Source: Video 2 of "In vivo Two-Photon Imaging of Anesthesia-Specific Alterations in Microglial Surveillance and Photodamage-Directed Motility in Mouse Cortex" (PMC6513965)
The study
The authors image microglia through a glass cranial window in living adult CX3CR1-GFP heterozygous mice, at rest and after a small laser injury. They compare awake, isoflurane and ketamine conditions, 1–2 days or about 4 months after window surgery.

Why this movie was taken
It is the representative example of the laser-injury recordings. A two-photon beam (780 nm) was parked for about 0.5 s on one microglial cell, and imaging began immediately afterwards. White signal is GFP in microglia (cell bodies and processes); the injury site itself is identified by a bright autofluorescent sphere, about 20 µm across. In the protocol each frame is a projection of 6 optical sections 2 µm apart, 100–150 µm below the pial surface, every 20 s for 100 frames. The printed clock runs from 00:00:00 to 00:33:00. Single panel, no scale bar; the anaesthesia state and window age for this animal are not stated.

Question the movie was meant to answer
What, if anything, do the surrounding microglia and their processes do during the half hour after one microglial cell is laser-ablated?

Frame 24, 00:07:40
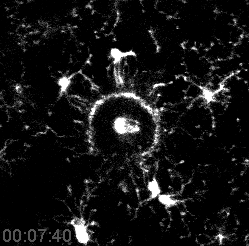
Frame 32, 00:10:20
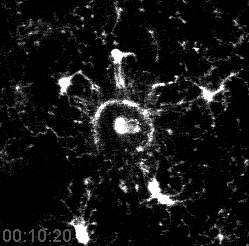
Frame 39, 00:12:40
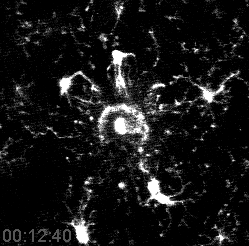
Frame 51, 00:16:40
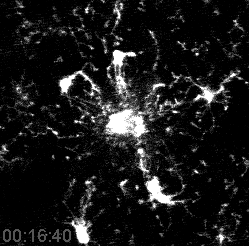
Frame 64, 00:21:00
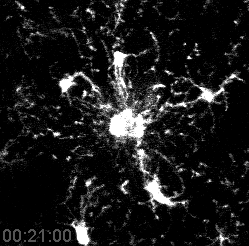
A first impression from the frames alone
An isolated GFP body appears, rounds up, then becomes a crescent without joining the response. Seen: nothing comparable is obvious there at frame 1. A diffuse patch appears by about frames 23-29, condenses into a bright round spot by frames 37-40, opens into a C-shaped body at about frames 57-74, and later thins while staying in place. The notes do not mention it. Inference: it could be a process tip forming a phagocytic cup around a secondary target, a process bulb held on a capillary or neuron, a detached microglial fragment, or part of a cell moving up into the slab. A focal, stationary event outside the cap suggests some microglial work here is not aimed at the lesion centre.

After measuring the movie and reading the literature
Microglial process swells locally, away from wound
In one recording of living mouse cortex, one faint curved microglial structure about 45 micrometres from a laser wound swells into a bright ball and then reopens as a thick C in the same place, while its neighbours reach for the wound.

The tests that would settle this cannot be run: there are no single z-planes, no frames before the lesion, no label for a target, and only one lesion movie. What follows is one event in one movie.

After a microglial cell is laser-killed, neighbours send processes to the wound. The first reader noticed a bright body off to the side that appears, rounds up, turns into a crescent and never joins in. That sequence is real. From frame 21 to 33 a thin streak becomes a patch; at frames 39-42 it is a nearly perfect ball about 7 px across; from about frame 45 it opens into a C that lasts to the end, thinning late. It stays within about 3 px while the field drifts smoothly. Of 11 persistent compact blobs tracked, it is the only one to go from round to C.

Two parts of the description change its meaning. First, it does not appear from nothing. Curved signal lies at the site from frames 1-5, four times the typical level. Its shape resembles the later C, but about a tenth of local bright spots match equally well, so identity of the arc is likely rather than proven. Second, it is not isolated at first: until about frame 24 a path above background joins it to the paired soma, and by frame 37 none is detectable in the slab. Its distance from the wound is about 45-48 µm, not 65-70.

The ordinary reading is favoured: an existing microglial process swells, gathers and spreads again while its parent arbor reorganises. A bead on the next process sits for about seven minutes and then moves back toward its stump, and other swellings form elsewhere. These support swelling; they do not reproduce the reopening. The owner cell and any link to the injury are inferred. The threefold rise in signal means material entered the region, so local z movement remains a serious rival.

A cup around an unlabelled object is possible: the C has a radius of about 4 µm and opens sideways. But it never closes, and its inside is brighter than its surroundings.

The paper does not mention the body in the text read, although it is visible, unmarked, in Figure 1B3. The lesion-related supplementary figures were not available. Thickened bulbous endings after laser injury, phagocytic cups and axon wrapping are already described. What is left as new is one stationary ball-to-C change.

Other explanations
1. Process wrapping or cupping a round unlabelled object (cell, swollen neurite, capillary cross-section), about 20%. For: C of 3.5-4.2 µm centre-line radius, signal there from frame 1. Against: no target label; it never closes; a solid ball comes first; the inside is not dark, 15-16 against 2-3 on either side, though blur from the bright arc can give that.
2. Structure moving in z through the 10 µm slab, or part of a deeper cell, about 15%. For: projections only; gradual brightening with about 3-fold more signal; link lost in plane. Against: outer-field frame correlation steady at 0.94-0.96; fixed position. A local z movement is not excluded.
3. Detached microglial fragment, about 3%. For: no link above other peaks after about f37. Against: it reopens and stays for over 15 min; a link may lie out of plane.
4. CX3CR1-GFP monocyte held in a capillary, about 2%. For: about 5.5 µm ball. Against: earlier signal at the site, gradual filling.
5. Drift, splice or display artefact, <1%.

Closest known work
Nearest: PMC4424843 (passages read): in mouse cortex after laser injury, processes near the wound 'thickened their bulbous endings' and spread to it, citing Davalos 2005. Same: bulbs on processes after focal injury. Left as new: one swelling that stays put and changes from ball to C.
PMC7250868 (passages read): CX3CR1-GFP spinal slices after axotomy; phagocytic cups form and retract, one over about 4 min. Same: cup-shaped process endings. Differs: slice, days after nerve injury, shorter example.
PMC4916329 (passages read): microglial processes wrap swollen axons in cortical slices. Differs: labelled target, no laser wound.
PMC5501159 (passages read): thermal ablation draws processes within minutes; single-cell phagocytosis follows 2Phatal later. Differs: whole-cell engulfment at the ablated cell.
PMC10952742 (abstract opening only): microglia near capillary pericytes; a lead for the capillary rival.
PMC3620049 (opened, keyword search gave no match).
Davalos 2005 and Nimmerjahn 2005 were not opened.

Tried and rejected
- Drift, duplicate or display artefact: rejected.
- Focus jump at f20-55: outer-field correlation flat. Soma areas vary (the top soma's area doubles) because processes merge into them; a poor focus proxy, not used.
- Aimed at the wound: crescent opens about at right angles and does not approach.
- Unique bright isolated body: 10 other persistent compact blobs exist; only the round-to-C change is particular, 1 of 11.
- Proof of same arc by template match: not decisive.
- Dark-centred cup: not supported; the inside is brighter than either side.
- Ring-like spot at (232,207): not a convincing second cup.
- Late linkage (f67-100): not judgeable, as background and new processes rise.

